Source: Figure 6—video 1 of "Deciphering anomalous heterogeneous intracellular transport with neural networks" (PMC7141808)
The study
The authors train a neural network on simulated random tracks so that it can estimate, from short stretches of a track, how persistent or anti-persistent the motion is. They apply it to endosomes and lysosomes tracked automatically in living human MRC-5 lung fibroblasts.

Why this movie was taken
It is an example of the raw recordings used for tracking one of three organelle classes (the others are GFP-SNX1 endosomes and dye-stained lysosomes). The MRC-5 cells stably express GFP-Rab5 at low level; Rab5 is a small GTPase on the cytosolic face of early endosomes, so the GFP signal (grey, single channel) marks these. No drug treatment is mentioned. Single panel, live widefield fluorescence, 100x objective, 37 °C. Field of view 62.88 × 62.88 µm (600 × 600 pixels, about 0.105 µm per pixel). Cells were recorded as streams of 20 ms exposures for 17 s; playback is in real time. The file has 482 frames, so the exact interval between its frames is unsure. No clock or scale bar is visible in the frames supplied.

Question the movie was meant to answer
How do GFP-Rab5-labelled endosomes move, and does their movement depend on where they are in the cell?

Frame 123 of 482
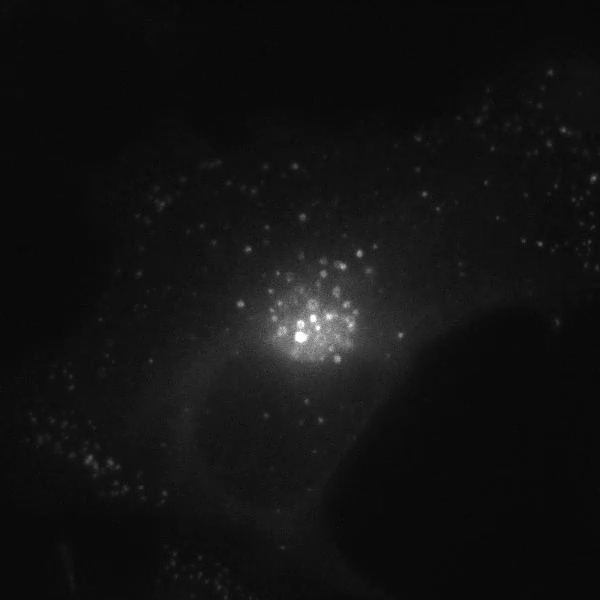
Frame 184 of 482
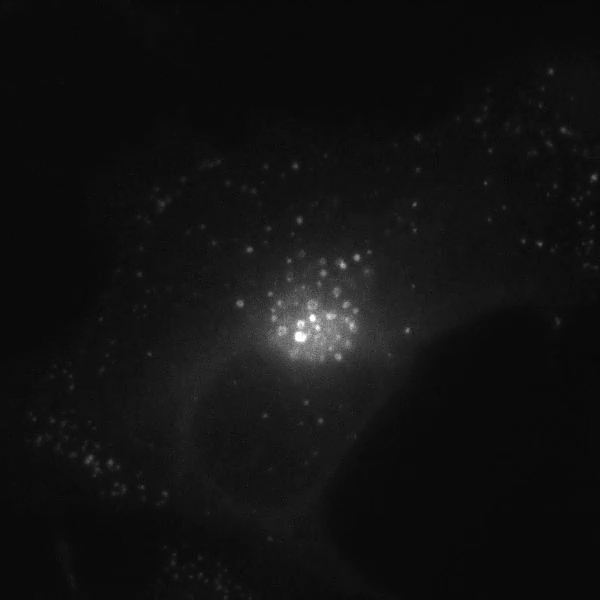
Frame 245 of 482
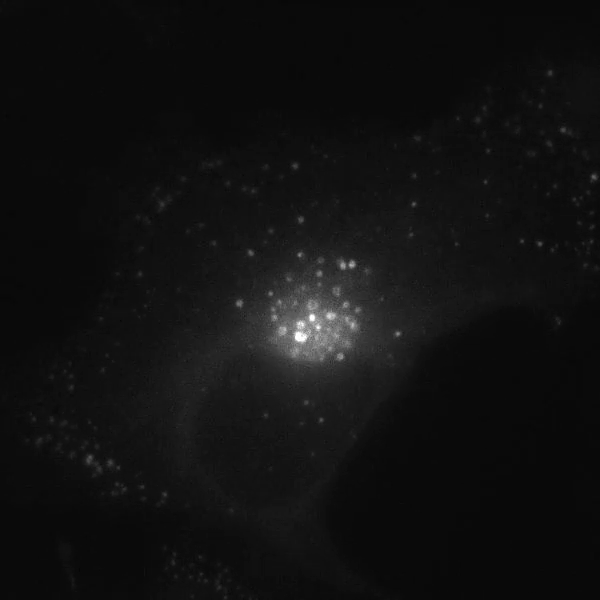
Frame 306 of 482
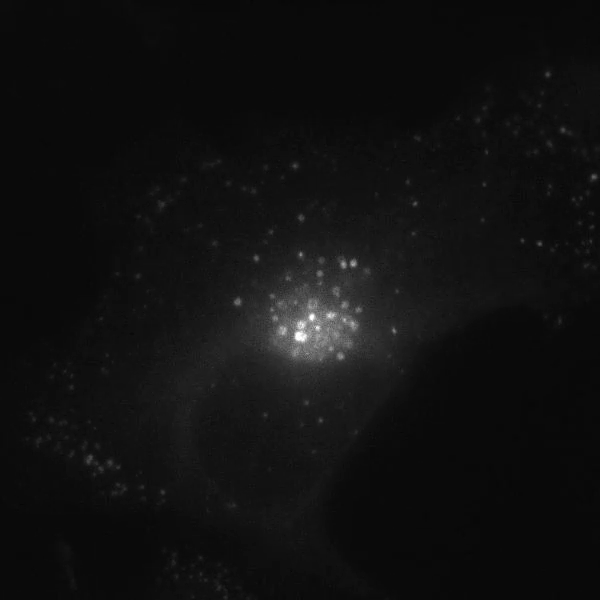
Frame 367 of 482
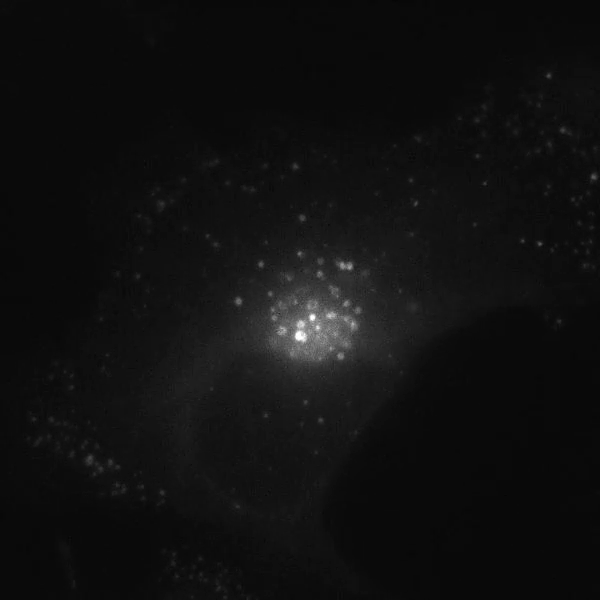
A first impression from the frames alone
The shuttling endosome repeatedly turns or stops at nearly the same inner point, short of the cluster. Seen: this endosome reverses repeatedly and once leaves focus and returns. By rough reading of the close-ups, its inward runs end in a similar place around frames 97-110, 303-317 and 427-482, about 8 µm from the cluster centre and within about 1 µm of each other. The notes describe the reversals but not this recurring stop. Inference: alternating opposing motors alone need not give a fixed turning point; a microtubule end or crossing, a change in track height, or an obstacle at that spot could. The later stops also last longer than the first.

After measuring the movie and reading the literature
A shuttling endosome returns to one inner zone
One early endosome in a human fibroblast came back three times in 17 seconds to the same patch about one micrometre across, short of the central endosome cluster, but one of the three visits was a pass straight along the patch and chance has not been ruled out.

Early endosomes are pulled inward by dynein and outward by kinesins, and they often reverse. The claim was that one bright Rab5 endosome keeps turning or stopping at nearly the same inner point, short of the perinuclear cluster. The deciding tests, labelled microtubules and three-dimensional imaging, cannot be made from this movie, and no other vesicle was seen to use the spot, so the cause is untested.

I followed it through all 482 frames; drift is below 0.1 µm. Its three large inward excursions came to 7.85, 8.22 and 8.03 µm from the cluster centre, within about 1 µm of each other, while its outer limits ranged from 8.45 to 11.9 µm. So 3 of 3 excursions reached one zone. But only 2 of 3 ended in a turn or stop. At frame 326 it ran along the zone at about 2 µm/s, across the cluster direction, and curved away. The two real stops are 0.56 µm apart, far above measuring error. The long wait before frame 313 was a creep, and an equally long slow period happened farther out. A single fixed stopping point is therefore not supported.

Is the tight zone more than chance? Paths rebuilt from its own steps rarely match it (p 0.003-0.017). Against that, permuting its runs gives 2 of 36, the track was picked for its look, and counting smaller turns brings in an inner turn 9.8 µm out that removes most of the contrast. Returning three times to some place is common in rebuilt paths. Chance stays a serious rival.

Better seen is reuse of routes. The excursion at frames 447-482 lay within about 0.15 µm of the route at 315-334, and the return after 206 lay about 0.2 µm from the earlier outward leg. The upper leg goes out of focus on both visits. This fits reversals on a few lasting filaments that come together near the cluster; filaments and motors are inferred.

Among few eligible tracks, 1 of 5 others here and 0 of 4 in the two other movies had a similarly tight inner side. I claim nothing beyond this one endosome.

Figure 6 of the paper overlays a matching track; the text passages read do not comment on it, and Figure 6 supplement 1 shows only fixed cells. Cargo stopping repeatedly at one obstacle and retracing its path is already published (PMC10645962), as is reversing at microtubule crossings (PMC5482975). This is one tidy example of known behaviour.

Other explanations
1. Chance: random reversals of one endosome in a small region, about 35%. For: n = 3, chosen after the fact, 2 of 36 by permutation; contrast fades at lower turn thresholds; surrogates return three times to within 0.6 µm of some place in 58-97% of cases. Against: surrogate p 0.003-0.017 at the 0.25 µm threshold; retraced legs, though these show a lasting track rather than a fixed stop.

2. Unlabelled obstacle or organelle at the inner side, about 8%. For: a dim vesicle sits just inward at the first stop (seen; detected there in 10-22 frames of 86-113); frames 315-422 form a loop about 2 µm wide. Against: the endosome ran along the zone at about 2 µm/s at frame 326.

3. Filament end or tether, about 5%. Against: it passed on along a smooth curve, and stops differ by 0.5-0.6 µm.

4. Drift, tracker or focus artefact, under 2%. Against: drift below 0.1 µm; the authors' own track has the same shape.

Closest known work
Nearest: PMC10645962 (opened): label-free tracking in which a cargo stops at a large visible obstacle, retraces its path, turns, and stops again at the same obstacle; intersections are common passageways. Same: repeated stops at one place and a retraced path. Differs: there the obstacle is seen. Left as new here: only that a GFP-Rab5 endosome in an MRC-5 cell does something similar, leaving by different legs, cause unknown.

PMC5482975 (opened): endolysosomes pass, pause, switch or reverse at microtubule intersections. Same: candidate cause. Differs: filaments imaged; no single cargo returning repeatedly in the passages read.

PMC3167862 (opened): GFP-Rab5 endosomes driven inward by dynein, direction switches infrequent; no recurring site in the passages read.

PMC10662051, PMC7873188 (abstracts only): reversals from opposing motors alone; pauses at microtubule ends.

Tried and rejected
Drift, repeated frames and tracker loss as causes. Phase-randomised and block-shuffled surrogates and exact run permutation. A revisit count, which did not separate the track from surrogates. Turn threshold, cluster centre and time window varied: threshold matters, the others do not. Other vesicles crossing the zone: 0 detections within 0.6 µm at threshold 6 and 3 isolated frames at threshold 4; at threshold 3, 24 scattered frames, which look like noise. The control, a known dim vesicle nearby, was found throughout (482 detections). So no crossing traffic was seen and the test of others passing the zone had no events. A common halt ring round the cluster: closest approaches of moving tracks range from 6 to 23 µm. The automatic tracker broke the focal track at the defocus, so the comparison set is incomplete.

